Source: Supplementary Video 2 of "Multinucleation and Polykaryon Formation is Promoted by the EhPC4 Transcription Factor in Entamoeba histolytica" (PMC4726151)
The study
The authors overexpress EhPC4, a DNA-binding protein related to human positive coactivator 4, in trophozoites of this human intestinal parasite (strain HM1:IMSS) and examine the effects on the cells by growth, DNA, gene expression and imaging assays.

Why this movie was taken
It is the live-imaging test of cell division in trophozoites transfected with pKT-3M-EhPC4, which makes Myc-tagged EhPC4. A caption in the opening frame names this plasmid. Supplementary Video 1 is the empty-vector (pKT-3M) control. Cells were synchronized by serum starvation, then plated in a chamber with serum-containing medium for 24 h at 37 °C and filmed with a 40x objective. The frames look like transmitted light, single panel, with no fluorescent marker. Images were captured every 2 s; the file repeats frames (about 499 distinct of 1995), so its playback time is not real time. No clock or scale bar is visible in the frames supplied.

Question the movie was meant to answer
How do trophozoites overexpressing EhPC4 behave when they go through cell division?

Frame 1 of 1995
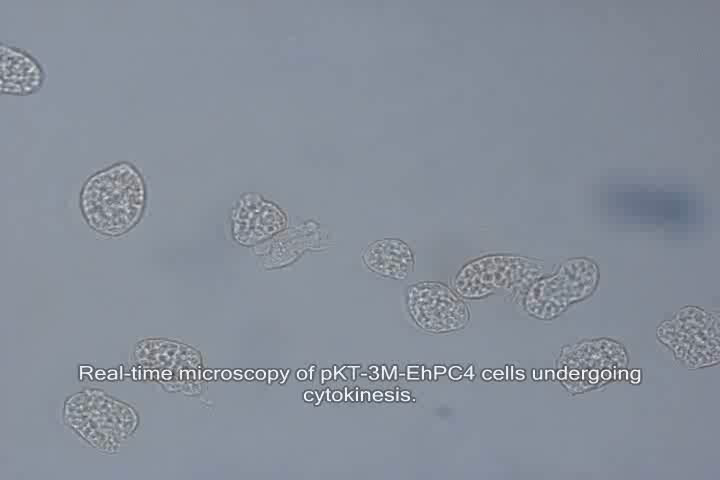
Entamoeba trophozoites are crawling, feeding cells that must divide without the tidy contractile ring of animal cells. In other work on E. histolytica (PMC2659751), the cytoplasm constricts at an unpredictable site, probably by actomyosin contraction, and the two halves pull apart, stretching a cytoplasmic bridge until it breaks. Sometimes a neighbouring amoeba helps by pushing through the bridge. In 8 of 40 divisions there, the bridge contracted instead and the halves fused again. Division is also uncoupled from the nuclear cycle, so a failed separation can leave one cell with extra nuclei or DNA. This experiment asks how cells carrying extra EhPC4, a nuclear DNA-binding protein, manage that last step; any effect on the cytoskeleton is probably indirect, through gene expression.

About a dozen attached trophozoites are in view, packed with the vacuoles and granules that give their endoplasm its coarse texture. Several look motile: one flattened cell is mostly thin, clear cytoplasm, and a cell at lower left trails a fine process, perhaps a uroid or retraction fibre. In the central cluster, a long, bent cell touches a neighbour with a slight waist. These could be two halves of a dividing cell, a cell starting to furrow, or simply crawling amoebae overlapping. Nuclei cannot be resolved, so no division is established yet; sustained narrowing or a stretched bridge would decide it.

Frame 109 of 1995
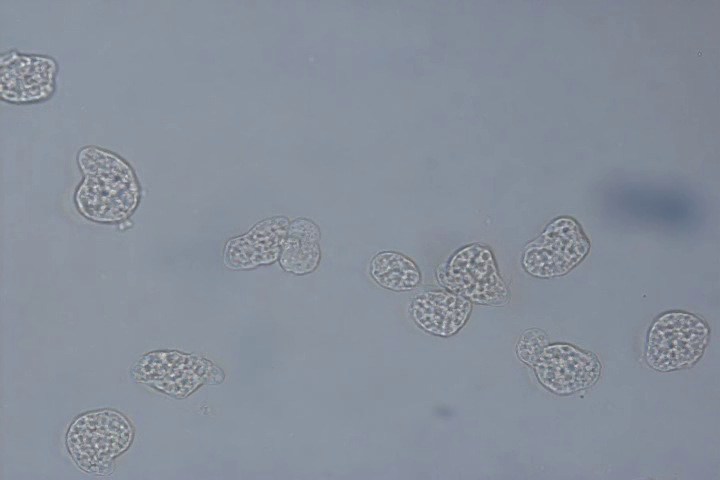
One pair in the central cluster may already be joined: the small cell at its edge and the cell just below it. A short, clear neck ran between them for about 13 s, then faded from view, leaving a narrow gap. A cytoplasmic bridge, an adhesive tether or touching pseudopods could each look like this, so the pair needs following. At 2 s per distinct image, this interval lasts about 36 s.

The other trophozoites are mostly crawling. Cells put out smooth, clear lobes that granular endoplasm then fills. This fits the bleb-driven motility known in Entamoeba, where cortical contraction, probably by myosin II, lets pressure push out membrane at weak spots. The large cell on the left now has a broad lobe at one end and a small tuft at the other, probably a uroid where used membrane gathers. The long, bent cell and its partner parted without a visible bridge, and the waist on one came and went, so they were neighbours.

Two other sites are worth following. The lower-right cell has a rounded, granule-containing lobe on a narrow neck, either a bleb or an unequal constriction. In the left-central pair, the flattened cell has rounded up against its partner; whether their cytoplasm is joined is unclear.

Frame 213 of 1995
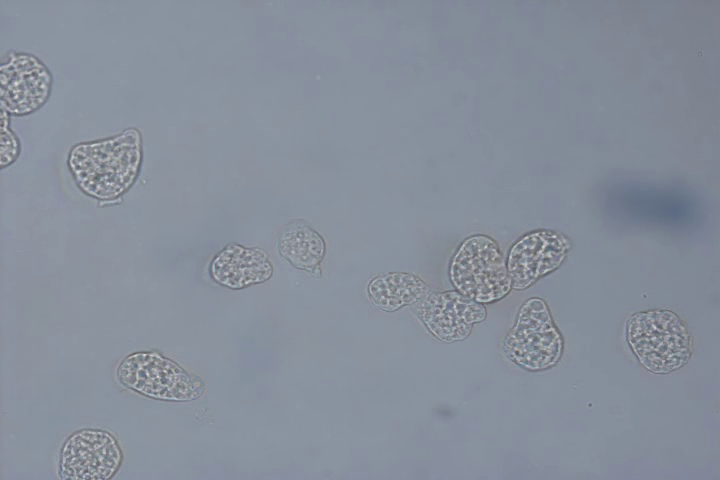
The small cell at the edge of the central cluster and its lower neighbour now look like one cell drawn in at the middle. Within about 35 s they first pressed together with separate outlines; then the junction opened into a broad neck with smooth sides, and fine granules now fill it without a visible boundary. A cytoplasmic bridge that shortened and widened would explain this best, so the pair may be two sisters in an unfinished division. Close overlap or new fusion is still possible, since a gap lay between them just before and no flow or nuclei can be resolved.

Elsewhere the cells remodel their cortex and change contacts. The lower-right cell's necked lobe quickly broadened, filled with granular endoplasm and was absorbed, and a new lobe later formed and widened into a pear shape. A cytokinetic furrow should keep narrowing, so this was a bleb or pseudopod, with cytoplasm probably driven in by actomyosin pressure.

The left-central pair separated early with no visible bridge. The smaller cell's pointed tail faces away from its former partner, which suggests a uroid or adhesion remnant more than a broken bridge. Another amoeba has come into view beside the top-left cell; the narrow junction there is cut off by the field edge and needs following.

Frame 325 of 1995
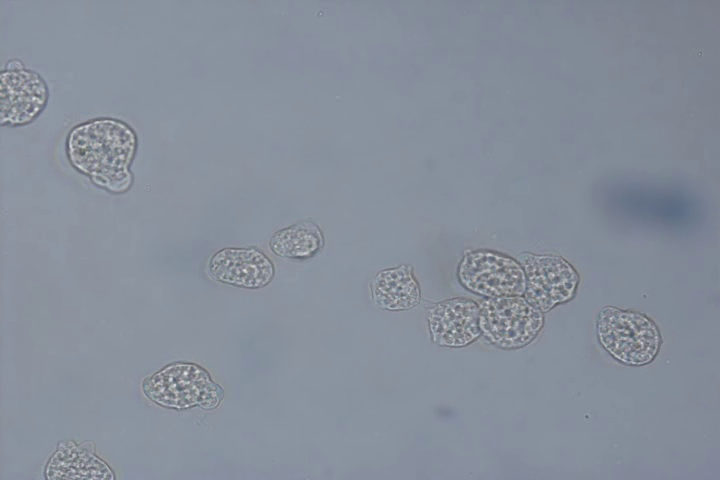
The two possible sisters are drawing their junction out in the way Entamoeba divides. Over about 37 s the broad, granule-filled neck lost its granules, tapered and narrowed to a hair-thin thread as the cells moved apart. Progressive thinning from a wide neck to a thread fits a stretched cytoplasmic bridge better than a sticky membrane tether, although a tether drawn out at the end of a close contact is not excluded. Both cells are smaller than most trophozoites nearby, as fresh daughters would be. No furrow forming in a single parent cell was seen, so sisterhood remains inferred.

The pear-shaped cell has meanwhile crawled into the cluster, rounding up against three neighbours. They press flat against one another but keep distinct boundaries, so this is aggregation, with no sign of fusion, and it shows how plain contact looks in these cells. It does not touch the thread, so there is no evidence of assisted division. The partner of the top-left cell has left the field, leaving that junction unresolved.

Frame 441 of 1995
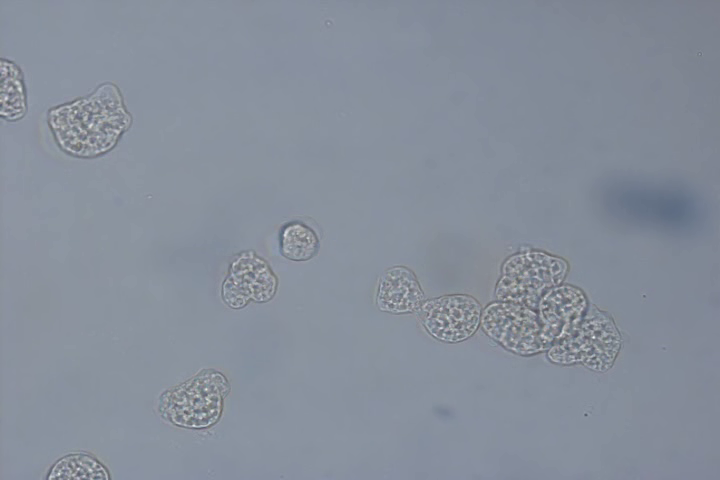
The two possible sisters have drawn back together over about 39 s instead of breaking apart. The hair-thin thread has given way to a short, narrow junction, onto which the larger cell now tapers. Shortening of the stretched cytoplasmic bridge explains this best, though recoil of an adhesive tether or simple renewed contact would also bring them together. Final separation has therefore not been shown. In other work on E. histolytica, one division in five ended this way, with the bridge contracting and the halves fusing again (PMC2659751), but no cytoplasm is seen crossing here.

The lone cell beside the cluster crawled into contact with its rightmost member, and the group then compacted. One amoeba appears to round up and partly overlap its neighbours, probably by crawling over them; the outlines still separate the cells, so this is not fusion. This group does not press on the narrow junction.

In the left-central pair, the smaller cell withdrew its thin clear lobe and rounded up, probably losing adhesion, while its neighbour became three-lobed. Those clefts are too recent to call furrows.

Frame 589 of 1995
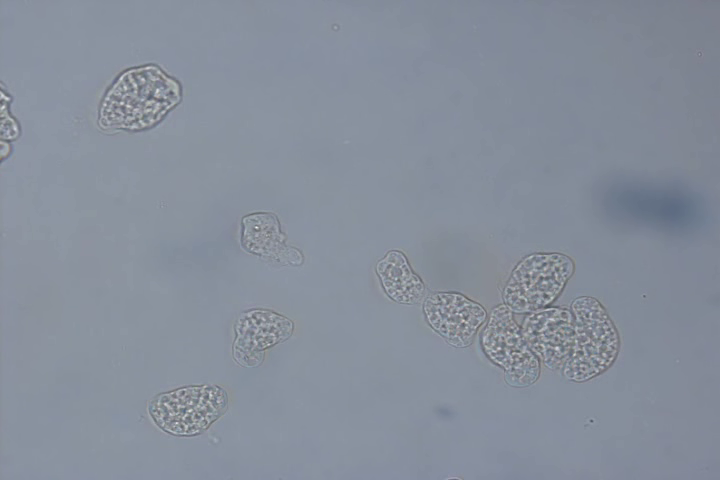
The cells are still crawling, and no division is completed over about 49 s. In the cluster, the overlapping amoeba climbed across its neighbours, going out of focus above them, and appears to have settled on the side nearest the possible sisters. Four outlined cells remain, which supports crawling rather than fusion.

The small cell that had rounded up put out a clear lobe, spread into a thin cylinder and moved off, so its rounding was a reversible loss of spreading. It then narrowed in front of a fan-shaped rear, which crumpled into a short, knobbed tail. This is probably a uroid being contracted by actomyosin, though an unequal constriction is possible; whether the neck persists will tell. Its neighbour lost its three-lobed shape within seconds, so those clefts were not furrows.

The possible sisters stay close, the smaller now elongated and tapering toward their junction. The link does not stretch, and it does not widen into the granular neck seen before. A stalled separation fits better than chance contact, because the pair has held together at the same ends since its neck thinned to a thread.

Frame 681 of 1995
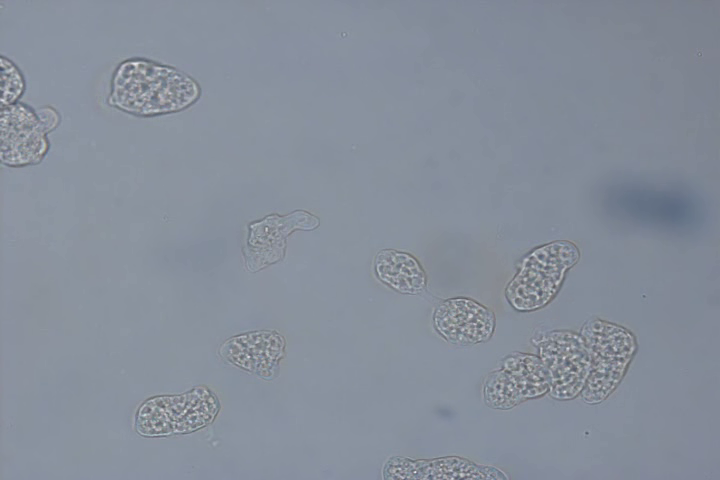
The two possible sisters are probably joined by a persistent link. Over about 31 s their short junction drew out again into a hair-thin thread as they moved apart. The larger cell first tapered to a point where the thread attached, as if under tension, then rounded up while the thread held. A second stretching along the same axis makes chance contact unlikely; a stalled cytoplasmic bridge fits best. A sticky membrane tether remains possible, and the thread has not visibly broken, so division is still incomplete.

The neighbouring cluster let go of the larger sister, and its top cell crawled free, later pushing out a clear leading lobe. One remaining member briefly pinched off a round, granular lobe that broadened within seconds, so this was probably motility or squeezing rather than a furrow. The thin left-central cell drew its knobbed tail back in within seconds, arguing against unequal constriction, then sent a clear, finger-like lobe out of another side.

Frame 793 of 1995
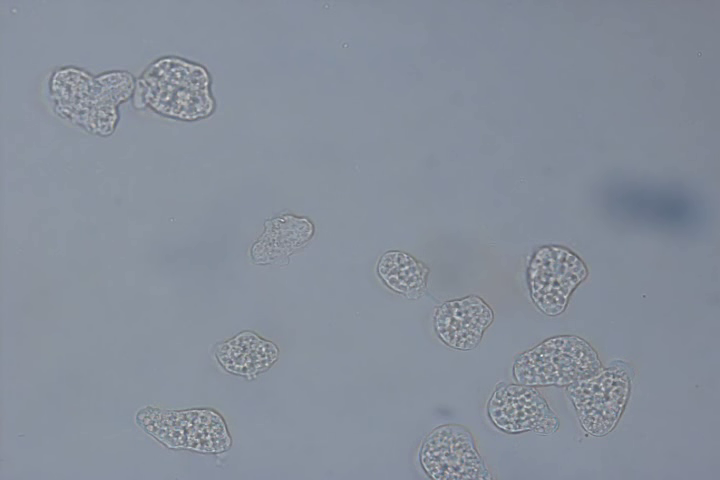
The two possible sisters stay linked for about another 37 s without separating. The hair-thin thread persists at nearly constant length, faint at times, while both cells keep remodelling. The larger puts out clear lobes away from the thread, yet its body hardly advances; the smaller becomes ruffled near the attachment. Bleb-driven activity is therefore not becoming the sustained opposite crawling needed to stretch the link. This fits stalled abscission, perhaps from weak traction, but a membrane tether remains possible, and one pair cannot tie this to EhPC4.

The flattened left-central cell grew its finger-like lobe into half of a dumbbell that lasted perhaps fifteen seconds, then widened into one compact body, so its waist was a motility shape or an abandoned furrow. In the cluster, three distinct cells slid around one another into a looser triangle, one ending with a knobbed, probably uroid tail. At upper left, the edge cell left its partner without a visible bridge and crawled against the neighbouring amoeba, arguing for contact over division.

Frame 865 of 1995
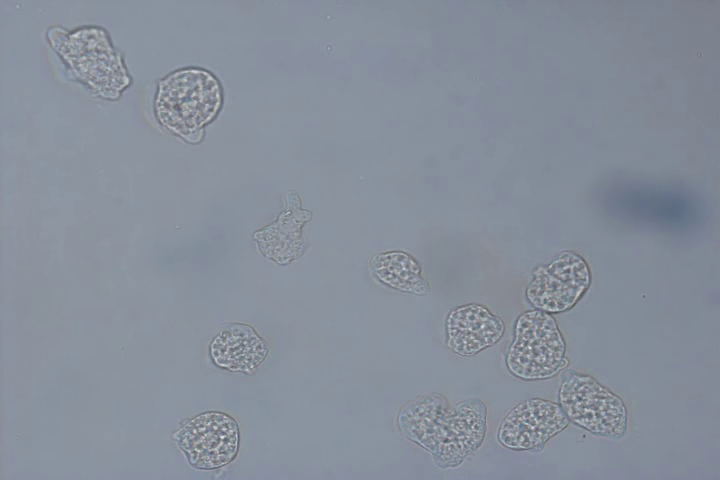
The two possible sisters may at last have separated. Their thread was still taut early in this interval of roughly 24 seconds, then faded to a short stretch beside the larger cell and is no longer visible. Both cells rounded up as it vanished, as a released tether would allow, and neither crawled far, so strong pulling probably did not break it. The thread has faded before, so loss of focus is possible. The smaller cell's new clear, tapered end, pointing toward its former partner, may be a remnant or simply a uroid.

In the cluster, the uppermost cell pushed out a broad clear lobe, filled it with granular endoplasm, then briefly became snowman-shaped as it reached the cell above. The waist widened within seconds, so this was pseudopod-driven crawling, not a furrow.

The upper-left pair parted without a visible bridge, supporting contact over division. The amoeba entering below is now two-lobed, but its cleft is broad and needs following.

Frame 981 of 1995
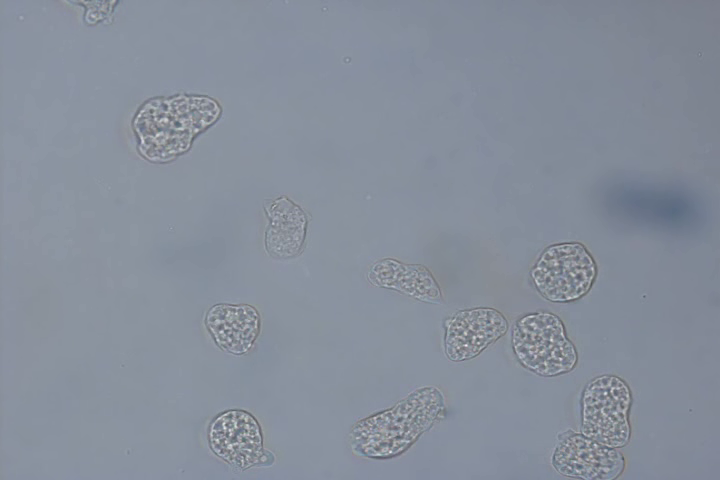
The two possible sisters had not separated: their thread is visible again for much of this interval, so I was probably wrong to read its disappearance as release. It likely slipped out of focus, although a new contact cannot be excluded. The smaller cell stretches into a tapered body whose tip draws out into the thread, while the larger sister forms a corner where it attaches, as expected under tension. Only the pointed tip is clear at the end, so a break remains unproven.

A neighbouring amoeba extended a lobe, pressed flat against the larger sister's far side, then pushed out lobes in the opposite direction. Their contact narrowed to a point and let go, leaving the sister tapered toward it. Adhesion and traction probably did this, and might have tugged on the thread, but the neighbour never entered the gap as a "midwife" would.

The two-lobed amoeba below became one elongated, granule-filled body, so its cleft lay between pseudopods rather than being a furrow.

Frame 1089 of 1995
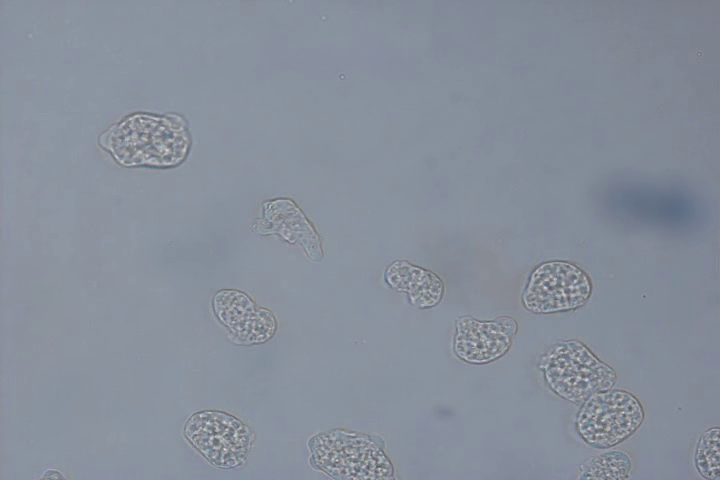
The two possible sisters may now have let go, on better evidence than before. Over about 36 s, the smaller cell's drawn-out tip shrank to a corner and then rounded off, and no thread spanning the gap has been visible since. A short, fine spike remained at that end for about 10 s, perhaps a stump of the thread, before it too vanished. The larger sister also lost its taper and began pushing out small clear lobes. Loss of both pointed shapes suggests that tension was released, but the thread has vanished and returned before, and no break was seen.

The smaller sister has since held a waist for about 20 s while shortening. It is not steadily narrowing, so bending or cortical contraction is likelier than a new furrow. The lower amoeba became a dumbbell and was one body again within seconds, again a motility shape. The lower left-central cell has just formed a sharp cleft between two granular lobes, which needs following.

The larger sister's neighbour extended a clear lobe, filled it with endoplasm and crawled against the lower-right cell; their outlines stay separate, indicating contact without fusion.

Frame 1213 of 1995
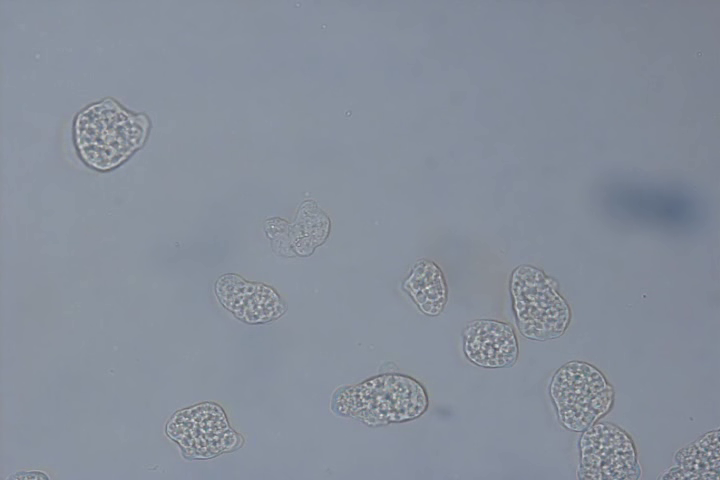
The two possible sisters now look separated. No thread has returned for about another 40 s, and each cell remodels independently: the smaller one's only pointed corner faces away from its former partner, and the larger rounds up. This strengthens release, although a thread out of focus remains possible and the break itself was never seen.

The cell beside the larger sister pushed out a granular lobe on a narrow neck, touched her, then refilled the neck within about ten seconds. Their contact shrank to a point, pulling her into a taper, and then let go. This was pseudopod flow and brief adhesion, well away from the sisters' gap, so not assisted division.

The lower left-central cell lost its cleft within about ten seconds, then formed a second, dumbbell-like waist that also relaxed within seconds, so neither was a furrow. Its thin neighbour spread into three arms, perhaps pulling in competing directions, and has kept a narrow constriction beside its smallest lobe for about 20 s; continued narrowing would suggest unequal division. The lower-right pair's contact also narrowed, but they met as separate cells.

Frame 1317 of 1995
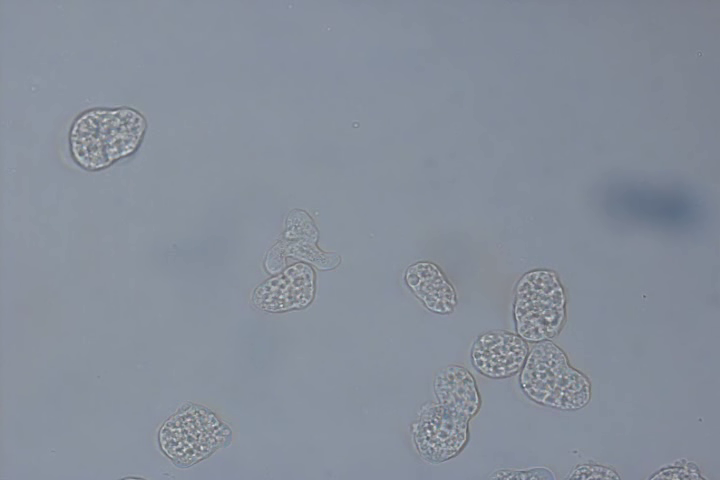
The possible sisters stay apart with no visible thread for about another 35 s, strengthening release without revealing when it happened. The smaller one's waist near one end faded as it became a short cylinder, so it was probably a cortical contraction.

The lower-right pair separated without a visible bridge, supporting contact over division. Its upper member rounded up, elongated toward the larger sister and now presses against her and her neighbour; all three outlines remain distinct.

The large lower-centre cell keeps changing direction, pushing lobes out on different sides while a ragged uroid gathers behind. One waist vanished within seconds; the new dumbbell, with a lobe toward the larger sister, is probably pseudopod flow again.

The thin left-central cell never pinched off its smallest lobe: it broke into several arms, then spread into an arch below a granular lobe, weakening the case for unequal division. Its neighbour crawled into the arch's hollow. That resembles a "midwife" approach, but no bridge is established there.

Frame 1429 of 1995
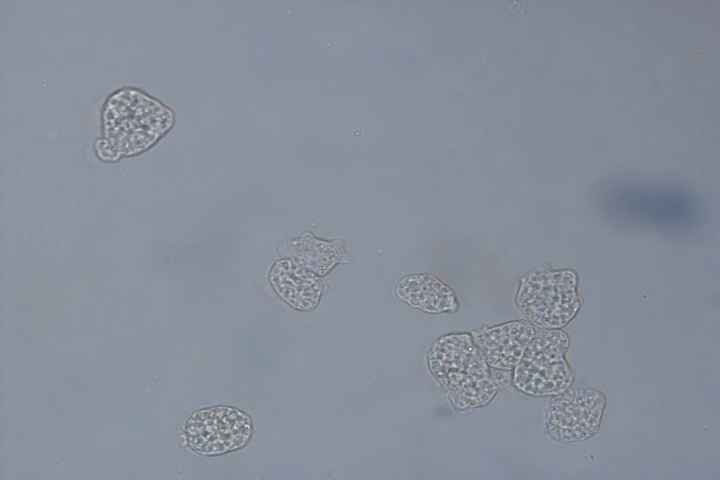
Contraction, pressure and adhesion still drive these trophozoites, and none divides over about 37 s. The possible sisters show no thread, but the smaller one has just formed a clear, pointed tip on the end facing her former partner. It could be a uroid or a bleb, or a hidden tether under tension, so release is slightly less secure; the larger sister shows no matching taper.

The lower-centre cell lost its dumbbell shape within seconds, reshaped into a head with a narrow tail, then drew the tail in while crawling against the larger sister. Endoplasm pushed forward by rear contraction would explain this better than a furrow. An amoeba entering from below was briefly two-lobed, then rounded up beside the cluster.

In the left-central pair, the arch gathered into one ragged body despite its neighbour's pressure, arguing against my "midwife" resemblance. The upper-left cell filled new clear lobes with granules as it advanced; its necked rear knob is probably a uroid, but needs following.

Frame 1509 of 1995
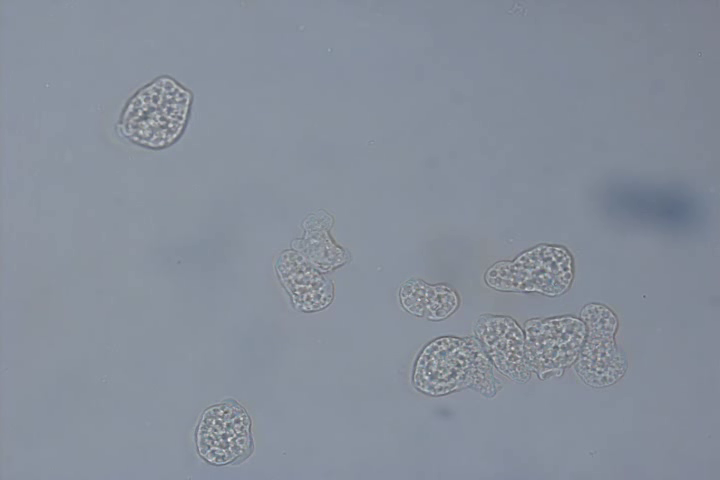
The lower-centre cell gives the possible hidden tether its best test so far. Within about 25 seconds it pushed a granule-filled lobe into the gap between the possible sisters, touched the smaller one, then drew back and swelled sideways, leaving a ragged wedge, probably its rear. Neither sister was visibly dragged and no thread appeared, so release looks more secure. This was the path a "midwife" would take, but no bridge was visible there to cut. The smaller sister had already lost its pointed tip, and shortly after the contact it formed a sharp cleft. Its earlier waists relaxed, so cortical contraction is likeliest, but a furrow remains possible.

The uppermost cluster cell tapered, let go, then put out a thin clear protrusion that granular endoplasm widened within seconds, pressure-driven flow again. The upper-left cell's rear knob shrank away, supporting a uroid over unequal division. The lower-right cell, now against the cluster, and the thin left-central cell have new necked lobes, too recent to call furrows.

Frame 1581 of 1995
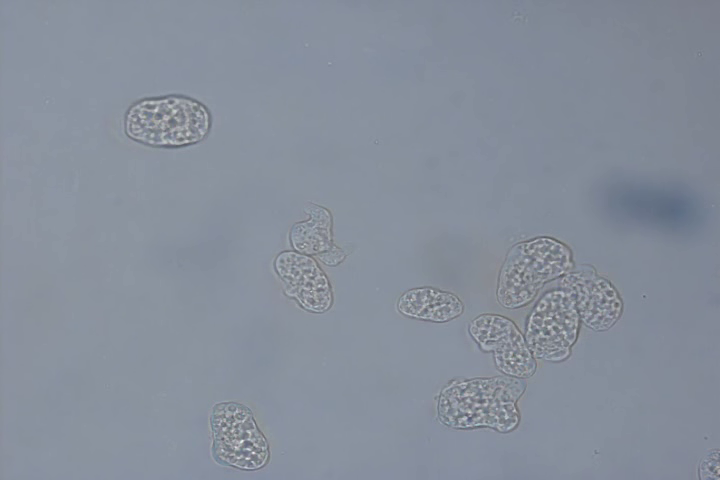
The clefts of the last interval proved to be reversible contractions of the cortex, and no trophozoite divides over roughly the next 24 seconds. The smaller possible sister's sharp cleft became a shallow dent within seconds, and the cell then smoothed into an oval, so that was not a furrow. No thread has returned.

The larger sister is now the cell to watch. As the lower-centre cell peeled away and crawled off, she bent beside her neighbour, and a one-sided cleft has deepened for about 13 seconds between two granule-filled lobes. Bending or pseudopod flow is likelier, because both lobes stay broadly joined, but continued narrowing from both sides would suggest a furrow.

The lower-right cell's neck refilled and the cell widened against the cluster, while the uppermost cell pushed a lobe down onto the same neighbour; outlines stay distinct, so this is contact. The upper-left cell's knob regrew, then vanished as the cell extended a lobe at the opposite end, consistent with a uroid. The thin left-central cell still holds a small necked lobe, unresolved.

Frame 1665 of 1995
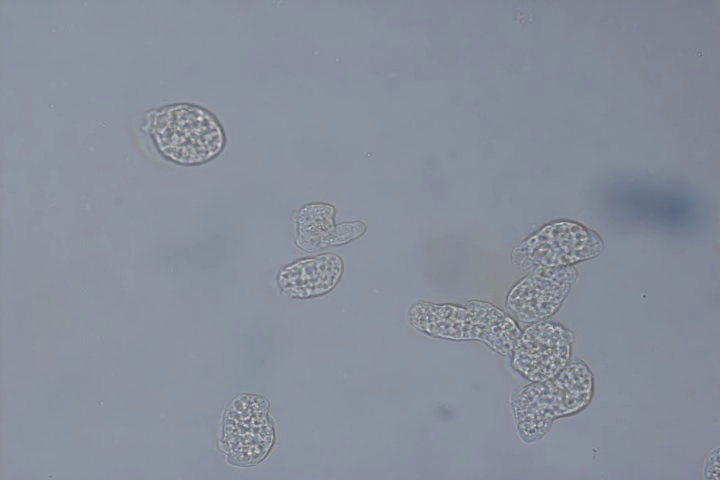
The two possible sisters are reversing their separation. Over about 28 s the larger one lost its cleft, so that was not a furrow, and formed a fine, pointed tip toward the smaller. A narrow link then appeared between them and widened into a granule-filled neck within roughly 10 s, and granular endoplasm now seems continuous through one elongated body with only a shallow notch. It repeats the opening neck seen early in the movie. A hidden cytoplasmic bridge that contracted would explain it, and such re-fusion is known from aborted E. histolytica divisions (PMC2659751), so Release now looks less secure than I judged. Fusion after a real break is a serious alternative, because no link had been visible for over three minutes. Tight overlap hiding a membrane also remains possible, since no flow or nuclei can be resolved. Either kind of merging would probably leave more than one nucleus in the cell.

The neighbours behave differently. The upper cluster cells overlapped and slid apart with outlines intact, so contact alone does not merge these amoebae. The lower-centre cell pressed on the larger sister from below, perhaps helping to push her toward her partner, then crawled away beneath her neighbour.

